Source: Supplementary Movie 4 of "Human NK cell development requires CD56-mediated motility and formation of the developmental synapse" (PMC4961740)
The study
The authors put human NK cells at different developmental stages on EL08.1D2, a mouse stromal cell line that supports NK cell development in culture, and use live and fixed confocal microscopy to examine how the two cell types interact and what the surface protein CD56 (NCAM-140) does in this.

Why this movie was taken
It is a close view of a single CD56bright NK cell, one of the two main blood NK subsets, sorted from peripheral blood and left on a confluent stromal layer for about 4 h before imaging. No blocking antibody or inhibitor is described for it. Grey is transmitted light; red is fluorescent anti-CD56 antibody added to the live cells, reporting CD56 on the NK cell. Single panel, one frame every 30 s, printed clock in min:s from 00:00 to 29:30, 37 °C. The scale bar is probably 10 µm (given for the matching figure, not printed in the movie).

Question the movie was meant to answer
How do the shape and position of a CD56bright NK cell on stroma behave over half an hour, and where on the cell is CD56 found?

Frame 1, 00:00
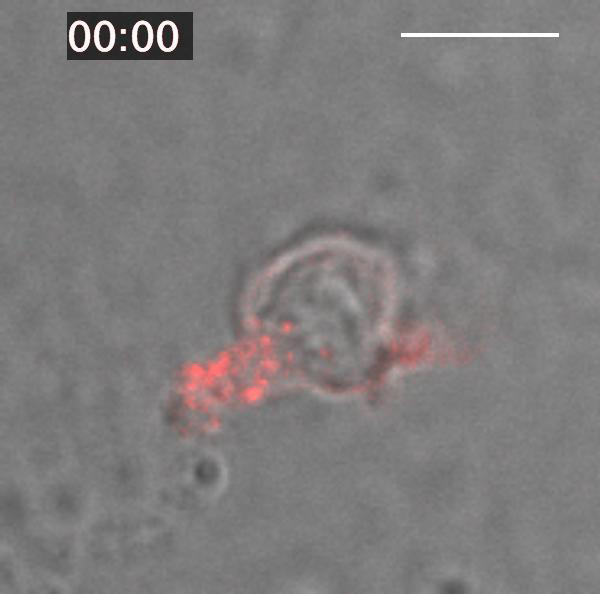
A human CD56bright NK cell has been sitting for about four hours on a confluent layer of mouse EL08.1D2 stroma, which is too flat to show much contrast here. Stromal cells give developing NK cells adhesive and short-range survival and maturation signals, so contact matters. Lymphocytes crawl on such surfaces by polarising: actin polymerisation pushes a thin leading edge forward, while myosin II contracts the rear, often into a stalk called the uropod, where many adhesion receptors gather. CD56 (NCAM-140) is itself an adhesion molecule, and the movie asks whether its distribution follows the cell's shape and movement.

The cell is already strongly polarised. Its rounded body, roughly 10 µm across if the bar is 10 µm, extends a thick process on one side, and CD56 is concentrated there in dense patches and puncta. The rest of the body's edge carries only a thin trace, while a weaker, diffuse CD56 zone spreads from the opposite side, perhaps a thin lamella or membrane out of focus. The CD56-rich process is probably a uropod, but one frame cannot show direction of travel. The puncta could be surface clusters or endocytosed receptor, and the live antibody may itself have promoted clustering.

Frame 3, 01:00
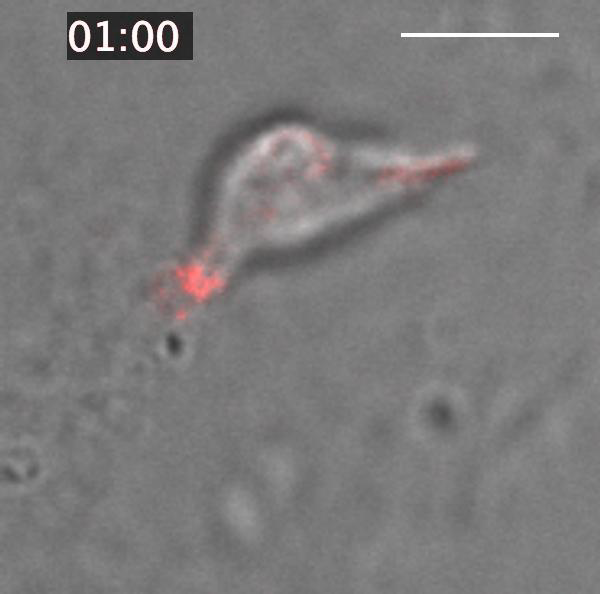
The NK cell remodels its front while staying anchored at its CD56-rich end, so it stretches and reshapes more than it travels. The apparent jump of the whole cell is mostly a shift of the field, because the granular texture beside it moves too; relative to that texture the CD56-rich process has hardly moved.

At 00:30 the opposite side carries a broad fan with faint, even CD56, which supports the earlier guess of a thin lamella. By 01:00 this side has become a tapered point with a CD56 streak, and the body is teardrop-shaped. The fan's actin sheet has probably collapsed or folded inward, though a focus change, suggested by the new dark halo, may hide some of it.

CD56 in the process draws into a denser, more compact patch at a narrowed stalk, as expected if myosin II contracts a uropod, but directed crawling is not yet shown.

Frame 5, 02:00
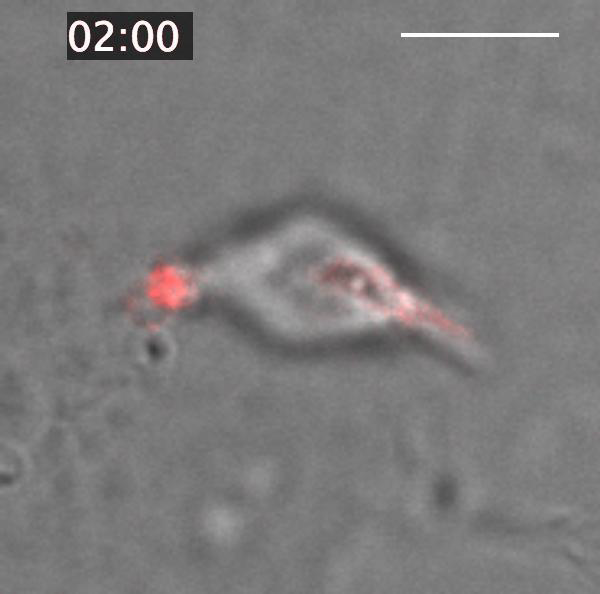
The NK cell pivots about its CD56-rich end: within a minute the body and pointed front swing through roughly 40°, while the CD56 knob stays beside the same stromal granule, shifting by perhaps 1 µm relative to it. An attached rear with a freely searching front would produce this, so the cell turns without gaining ground.

At 01:30 the front spreads a fan with faint, even CD56 on the side toward which it is turning. By 02:00 the fan is gone and the tip points that way. Repeated protrusion and collapse now looks likelier than focus alone, although focus still varies. Actin-driven spreading probably tests a new direction before membrane is withdrawn; CD56 around a dark pocket behind the tip may mark folded or internalised membrane.

CD56 packs into a rounder, denser knob behind a narrow neck, strengthening the uropod interpretation. The knob looks like an anchor, but its position does not show that CD56 itself provides the adhesion.

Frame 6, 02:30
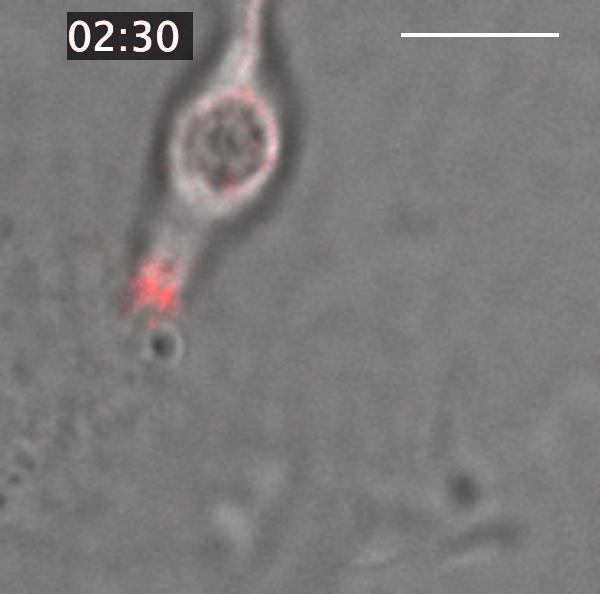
The NK cell swings round its CD56-rich end again, faster and further. In 30 s the body sweeps through roughly 65°, away from where its tip had been pointing, moving about 10 µm, while the CD56 patch stays beside the same stromal granule. Other stromal landmarks shift only about 1 µm, so this is real turning. Such a sweep suggests that the body and front grip the stroma weakly and the rear holds. A new protrusion probably pulled the body round, though passive swinging on the tether is possible.

The body rounds up between two processes, and the front narrows into a process running out of view. Thin CD56 outlines the body and front, as expected for surface receptor in a mid-cell optical section, so CD56 is enriched at the rear but not confined there. The rear patch is looser and its neck wider, so its compaction is reversible or partly focus-dependent, and tight packing is evidently not needed to stay anchored.

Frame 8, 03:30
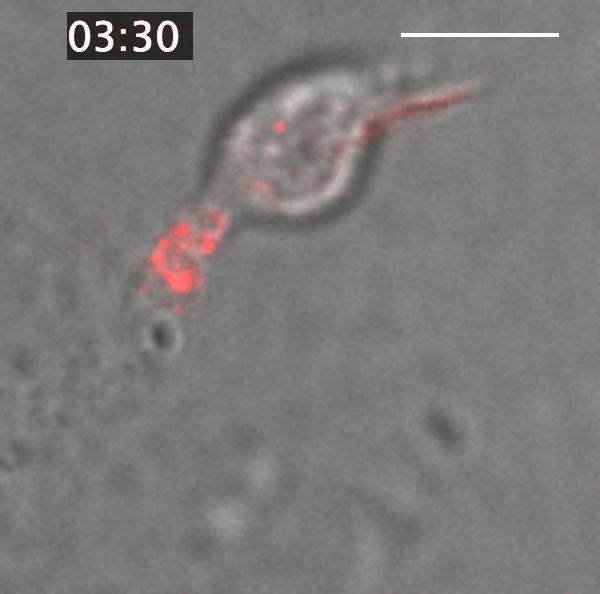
The NK cell turns again, then holds its new heading and stretches. The body pivots about 20–25° about its rear, nearly all in the first 30 s; after that the turn stops and body and rear separate slightly more. The front process probably withdrew and regrew: only a short bright stub is visible at 03:00, when the body is out of focus, but by 03:30 a slender process about 8 µm long points roughly 60° from the old one. CD56 lines it, perhaps looking stronger because two membrane faces lie close together.

The dense CD56 shifts about 2 µm toward the body relative to the stromal granule, while faint CD56 remains near the granule. The tip may therefore still hold as receptor-rich membrane moves up the stalk, or the uropod may be starting to detach. CD56 rims small round pockets there, and puncta overlie the body; these could be membrane folds, surface clusters or endocytic vesicles.

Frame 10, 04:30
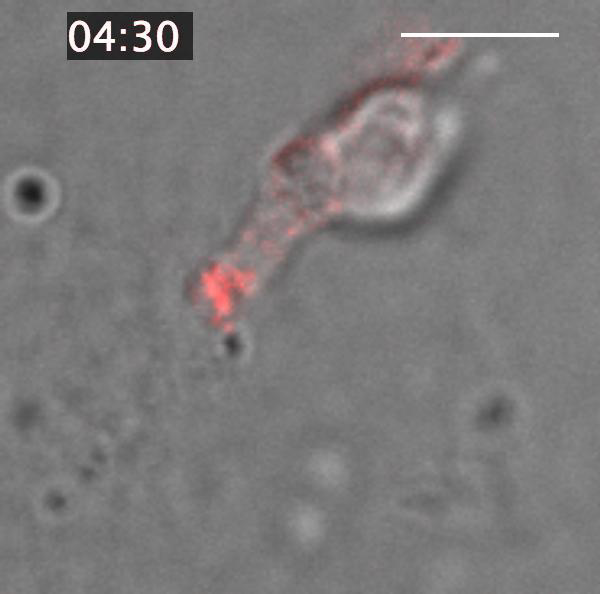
The NK cell keeps its rear anchored while the front searches to either side. Relative to the stromal granule, which shifts with most of the field, the body swings back about 15–20° by 04:00, then returns by a similar amount, so it ends near its earlier heading with little net travel. The slender front process gives way to a broader, frayed CD56-bearing fringe along one flank; by 04:30 that fringe is mainly ahead of the body and on the opposite flank. Actin-driven protrusions are probably being built and withdrawn from side to side.

The dense CD56 returns about 1.5–2 µm toward the granule and compacts near the tip, so the uropod detachment suggested at 03:30 now looks less likely. The stalk, narrow at 04:00, becomes broad with a waist where it meets the body, perhaps because cytoplasm enters it or actomyosin constricts that junction, though focus also changes. Faint CD56 puncta and thin rims mark this widened stalk, so the receptor extends along it but remains most concentrated at the attached end.

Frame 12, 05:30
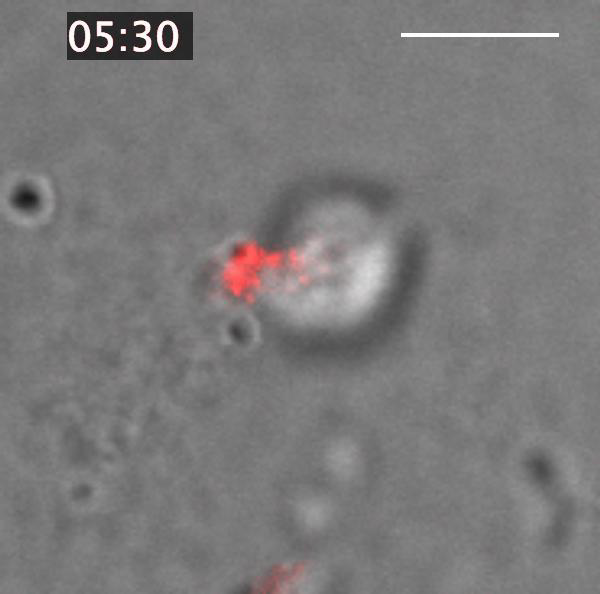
The NK cell splits its front, loses both protrusions, and draws its body back to the anchored rear. By 05:00 it has pivoted another 40° or so about the CD56 patch, and its front is stretched between two processes with weak CD56, giving the body a triangular shape. Two fronts probably competed, neither gripping well enough to move the cell. By 05:30 neither is visible; the body has rounded up and lies about 6 µm from the patch, down from about 13 µm at 04:30, while the patch stays within about 1 µm of its place beside the stromal granule. In ordinary crawling the rear is pulled toward the body, so this reversal strengthens the anchor interpretation. Actomyosin contraction probably shortened the stalk.

A second CD56 cluster at the neck at 05:00 becomes a short trail joining patch to body as the stalk shortens. The patch is sharp but the body blurred, so the body may have lifted from the stroma, and defocus could hide thin protrusions and surface CD56. Another CD56-bearing structure, probably a second NK cell, enters the field.

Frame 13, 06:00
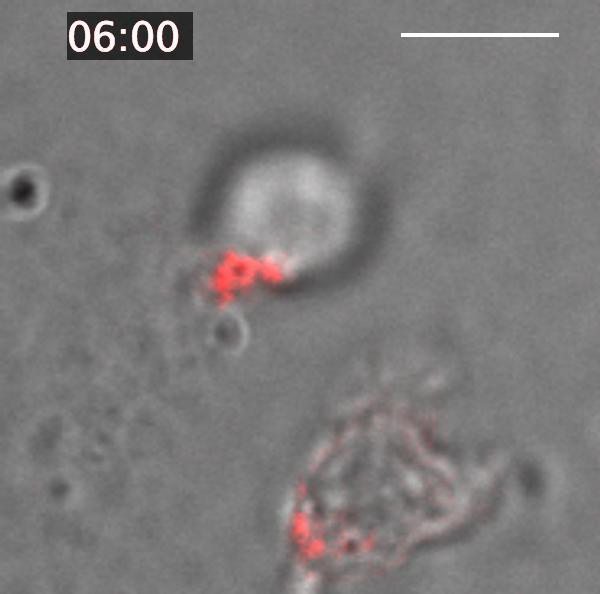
The rounded NK cell body pivots again, about 45° around the CD56 patch, which keeps its place beside the stromal granule. Body and patch stay 5–6 µm apart, so the stalk shortening has largely stopped. With no visible front to pull it, the body may be swinging passively on its tether, an option that now gains weight, although blur could hide thin protrusions. CD56 that trailed over the body is now mostly a compact cluster where the patch meets it, perhaps because membrane was gathered into the short neck.

The structure that entered earlier is clearly a second NK cell. Its ruffled side has advanced several micrometres into the field, while its densest CD56 lies on the trailing side, beside a stalk running out of view, and thin CD56 lines its edges. Rear enrichment of CD56 is therefore not peculiar to the first cell. The second cell is sharp while the first cell's body is blurred, which fits that body having lifted. The two cells are not visibly touching.

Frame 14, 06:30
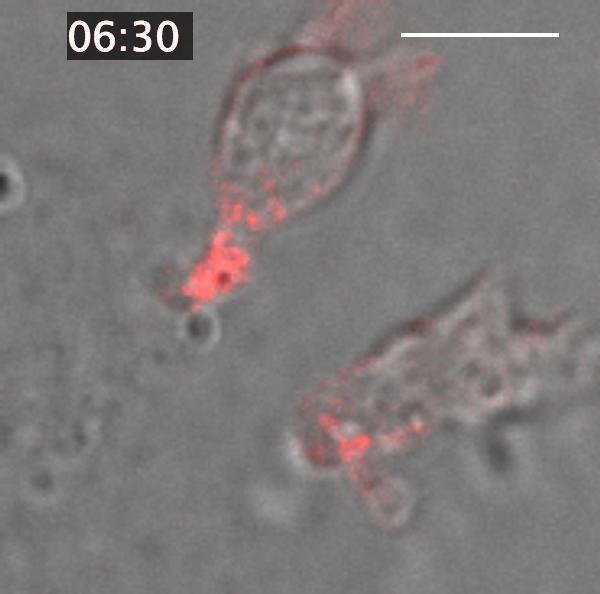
The first NK cell re-extends from its anchored rear. In 30 s the body moves about 5–6 µm relative to the stromal granule and turns only 10–15°, so its distance from the CD56 patch doubles to about 10 µm, while the patch shifts by less than 1 µm. Two diffuse, CD56-bearing fans now spread ahead of the body, so renewed actin protrusion probably pulled it outward, which makes a purely passive swing less likely here. Body and patch are now sharp together, suggesting the body has settled back toward the stroma. The cluster at the neck becomes a taut stalk with separate CD56 puncta at its base, as if gathered membrane were drawn out.

The second NK cell elongates and truly crawls: its body and CD56-rich rear both advance about 7 µm, and a short CD56-bearing process, perhaps its retracting stalk, projects from the rear. CD56 enrichment therefore accompanies a mobile rear too, and does not by itself mean anchorage.

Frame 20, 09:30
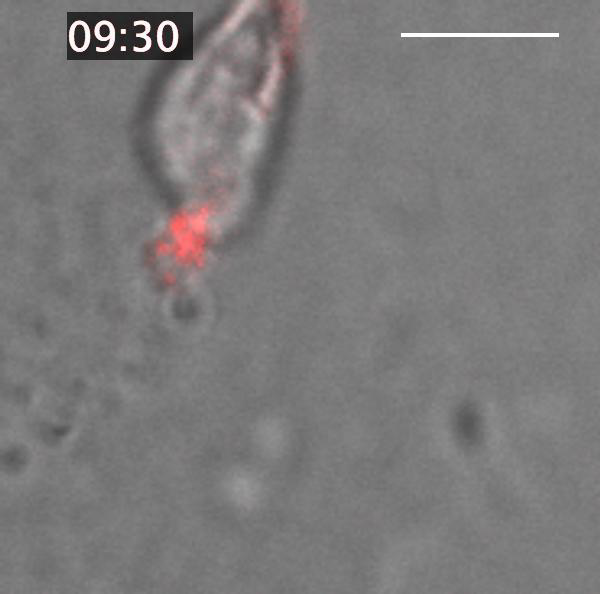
The first NK cell sweeps widely about its CD56-rich rear, then settles over one side of its foothold. It turns about 50–60° over the first minute, sending out a CD56-bearing fan that bends further round than the stalk. In the next 30 s it swings back by some 80–90°, with protrusions now on the other side, and later headings vary by only about 10°. The body remains about 9–11 µm from the foothold, and the rear tip stays within roughly 2 µm of its place beside the granule. New actin-driven fronts probably pulled the body each way without breaking rear adhesion. The blurred dome on its flank at 07:30 could be a bleb or a lifted protrusion.

CD56 follows the stalk's shape: a dense tip with scattered puncta when stretched, a broader spread when the stalk shortens and widens, then a compact patch at 09:30, when the body is out of focus.

The second NK cell meanwhile crawls off, its rear averaging about 16 µm/min until it leaves view. Its CD56-bearing knob persists and trails, so it looks like a mobile uropod rather than the retracting stalk I suggested earlier.

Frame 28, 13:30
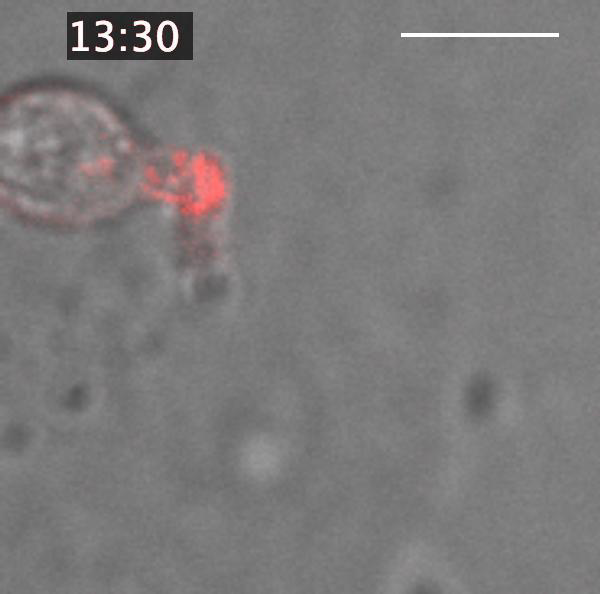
The NK cell keeps its foothold through another wide search, but the dense CD56 has now moved off that foothold. From 10:00 to 12:00 the body sweeps about 120° round its rear. It comes within about 6 µm of the patch at 11:30 as a slender CD56-lined process reaches ahead, then moves out again with a broad front. It swings back roughly 60° by 13:00 and partly returns by 13:30.

CD56 is compact at 11:30, spreads as puncta along the stalk at 12:00–13:00, then gathers again. By 13:30 the stalk is bent: the dense CD56 sits at the elbow, about 2 µm farther from the stromal granule than at 09:30, while a faintly CD56-positive arm still reaches the granule. The body's pull probably bent the stalk, with the arm acting as the tether, or the uropod may be starting to peel off. I earlier treated the dense knob as the anchor; the tip of the arm now looks more likely to hold the cell. How little CD56 that tip carries is uncertain, because the granule beside it has blurred to about a third of its earlier contrast, so the tip probably lies below the focal plane.

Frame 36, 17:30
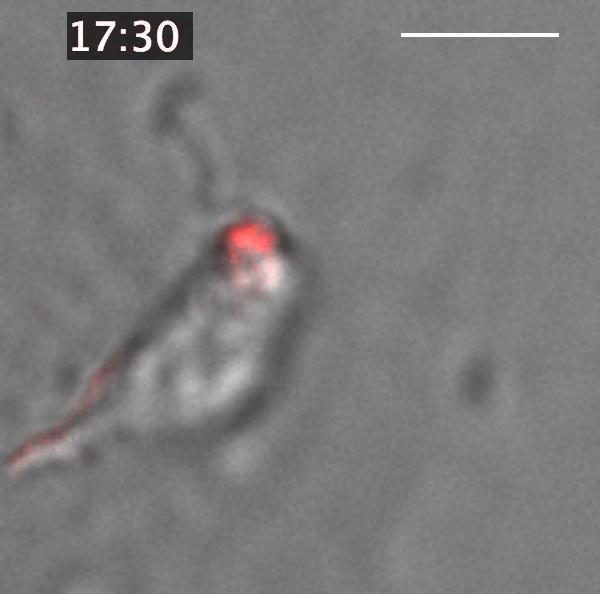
The NK cell searches on one side of its foothold, then reverses, throwing its body across the anchored rear. By 14:00 it has swung roughly 75° about the stalk tip, and until 16:00 it points within about 25° of that heading, with broad CD56-bearing fans that spread and shrink, so actin protrusions probably form without enough grip to free the rear. At 16:30 it stretches furthest, its body about 17 µm from the foothold behind a CD56-lined front. Within the next 30 s that front is lost and the body, now blurred, is drawn back some 17 µm onto the foothold, so it probably lifted; a short process already points the opposite way. By 17:30 the body lies beyond the foothold, led by a slender CD56-lined process.

The bent stalk straightens by 14:30 and CD56 spreads along it, but a dim tip persists beyond the dense CD56 through 16:30, still beside the granule. That fits a tip that holds while receptor shifts, although its blur could hide CD56. CD56 gathers into a patch about 4 µm across at 17:00. At 17:30 it caps the rear pole directly, within about 1 µm of its 16:00 position, with no separate stalk visible. Contraction probably absorbed the stalk, but the body hides the old foothold, so release remains possible.

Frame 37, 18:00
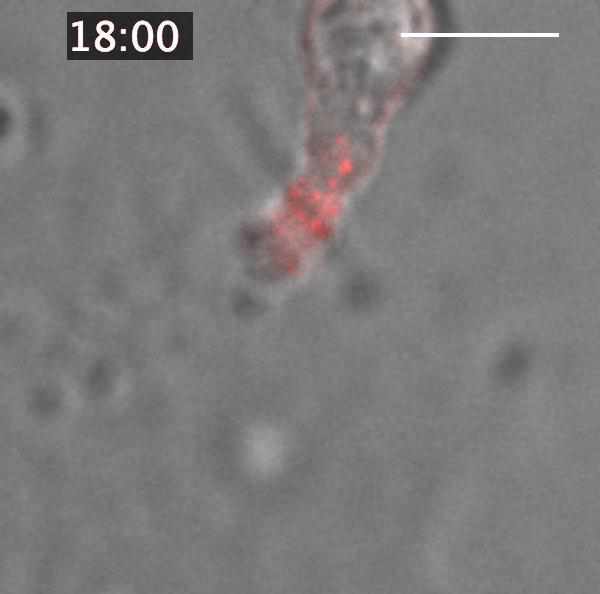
The NK cell throws its body back across its foothold, reversing the heading it had just taken. In 30 s the body moves roughly 20 µm relative to the stromal granules and ends almost 180° from its previous direction, while the CD56-rich rear shifts only about 2 µm. The slender leading process is gone, so it probably lost its grip and withdrew, and a new front, hidden because the body now runs out of view, may have pulled the cell the other way. The route was not captured, so the body could have pivoted round the rear or passed over it.

A broad stalk about 10 µm long reappears, making the rear release I left open at 17:30 unlikely. The compact CD56 cap becomes many puncta along this stalk, as expected if membrane gathered by contraction is drawn out again. CD56 is densest midway and weaker at the blurred end knob, while a thin trace outlines the body.

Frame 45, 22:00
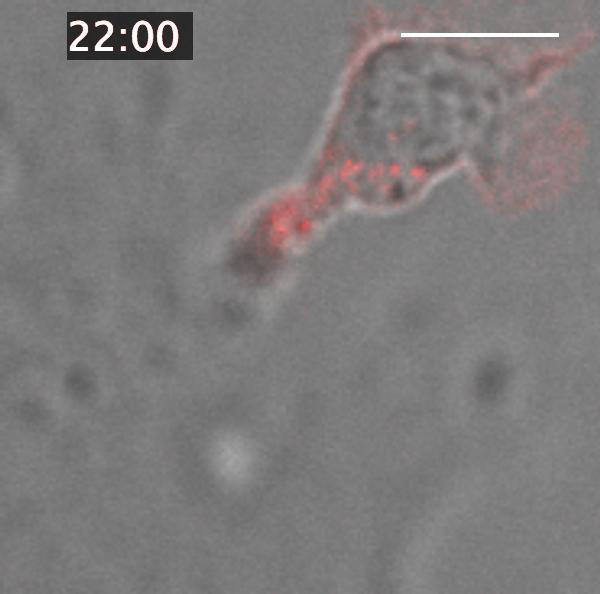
The NK cell keeps its foothold and returns to sideways searching, ending with a broadly spread front. Its body swings about 40° round the rear by 20:00, then back through some 60°, with about 25° of that in the last 30 s. The rear knob stays within about 1 µm of its place beside the stromal granule. At 21:30 the body is defocused, probably lifted. By 22:00 it is sharp and angular, with a broad fan carrying faint, even CD56 and a slender CD56-lined process, so new actin protrusions have probably gripped the stroma and pulled it flatter.

CD56 gathers into a ball about 4 µm wide at the neck by 21:30, then spreads as puncta along the stalk and the back of the body as the cell stretches, which again fits membrane being drawn out. The CD56-poor end knob is present throughout. It is blurred, however, like the granule beside it, so it probably sits below the focal plane, on or between stromal cells, where its CD56 would look dim.

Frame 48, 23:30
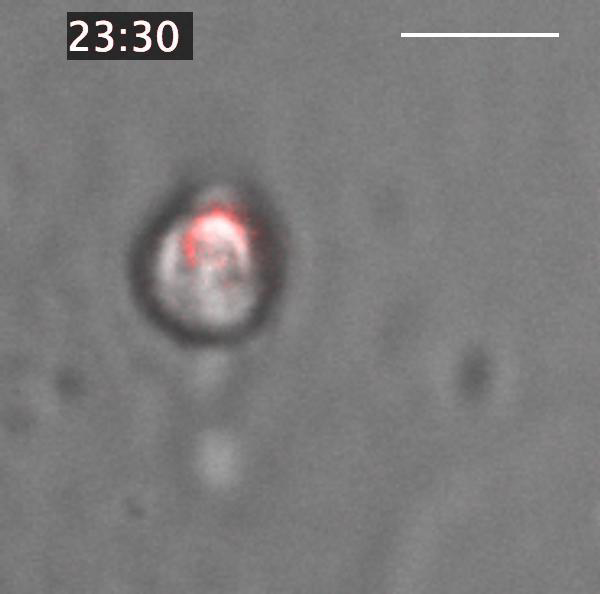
The NK cell gives up its spread front and draws its body back onto its foothold, ending as a compact, rounded cell. The broad fan and slender process are gone by 22:30 as the body swings about 45° round the rear, then it swings partly back by 23:00, throwing out a blurred spike and a curved sheet that are also gone 30 s later. The body closes from about 15 µm to 12 and then 9 µm from the stalk tip, and in the last 30 s moves to within about 2 µm of the old foothold. Both sets of protrusions probably failed to grip, letting actomyosin shorten the stalk, so this resembles the 05:30 and 17:00 retractions more than forward crawling. The bright body and thick dark halo suggest it has lifted above the focal plane.

CD56 puncta along the broad stalk collect toward its neck by 23:00, then form a dense arc about 4 µm across at 23:30, overlapping the body. This may be the shortened uropod seen nearly end-on. The body now hides the stromal granule and the foothold, so detachment cannot be excluded.

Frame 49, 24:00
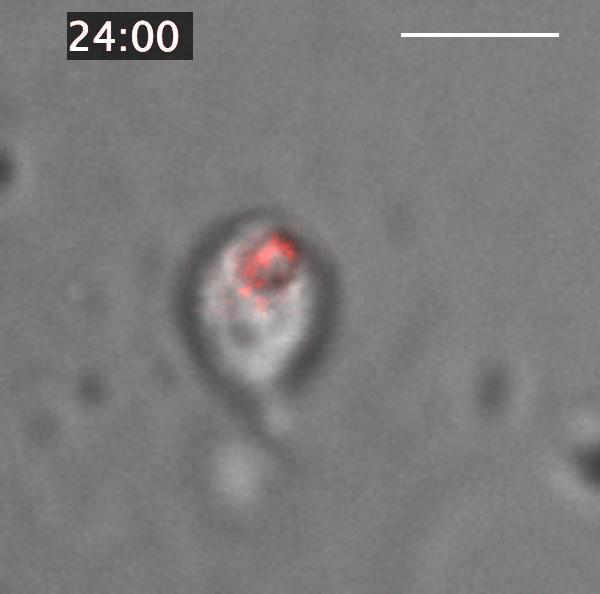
The NK cell re-polarises from its rounded state but stays compact and does not re-extend its stalk. The body changes from round to teardrop-shaped, tapering away from the CD56-rich pole toward a short, faint process, probably a new actin-driven front starting on the side opposite the uropod. No CD56 is detectable on the process, but it is blurred, so a weak trace could be missed.

Relative to stromal landmarks, which themselves shift with the field, body and CD56 cluster move together by about 2–2.5 µm, obliquely to the taper: the CD56 cluster goes mostly sideways and only about 1 µm toward the new front. Earlier swings mostly moved the body around a nearly fixed rear, so this joint shift may mean the foothold is slipping; an attached, shortened uropod tilting under a raised body would look similar and fits the sideways component better.

The CD56 arc becomes a patchy ring about 4 µm across with a darker centre, plus puncta trailing toward the body. This supports the guess of a uropod seen nearly end-on, with receptor on its surface, although a membrane fold remains possible. The foothold is still hidden, so detachment is unresolved.

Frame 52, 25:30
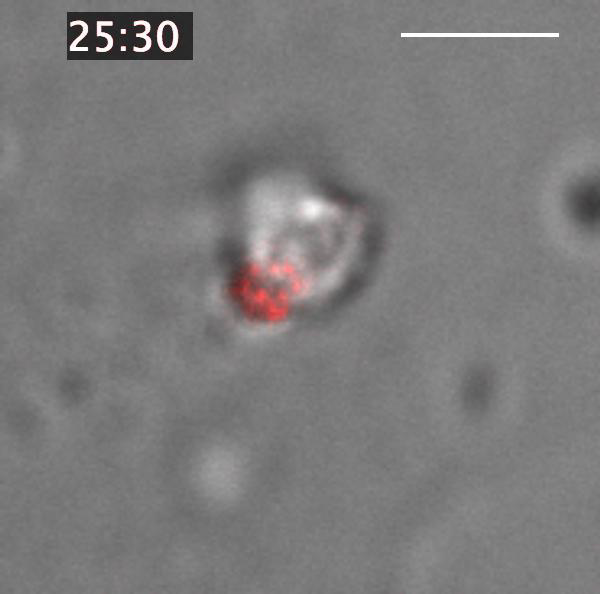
The NK cell repeats its reach, fail and flip cycle, and its rear still holds, so the detachment I left open at 24:00 now looks unlikely. By 24:30 the body stretches at least 19 µm from the rear and pinches into two lobes, with a slender process running out of view, probably an actin-driven front pulling cytoplasm forward. By 25:00 that front is gone, and a shorter, blurred process points roughly 40° away. In the last 30 s the body swings about 125° to the other side of its rear. The rear moves about 2 µm toward the front during the stretch, then stays within another 2 µm, so its foothold may slip or the uropod may tilt.

The CD56 ring becomes a side-on knob at 24:30, strengthening the end-on uropod reading, then trails toward the body and regathers as a punctate ball about 4.5 µm across. CD56 lines the sharply focused process at 24:30, so its apparent absence at 24:00 was probably due to blur.

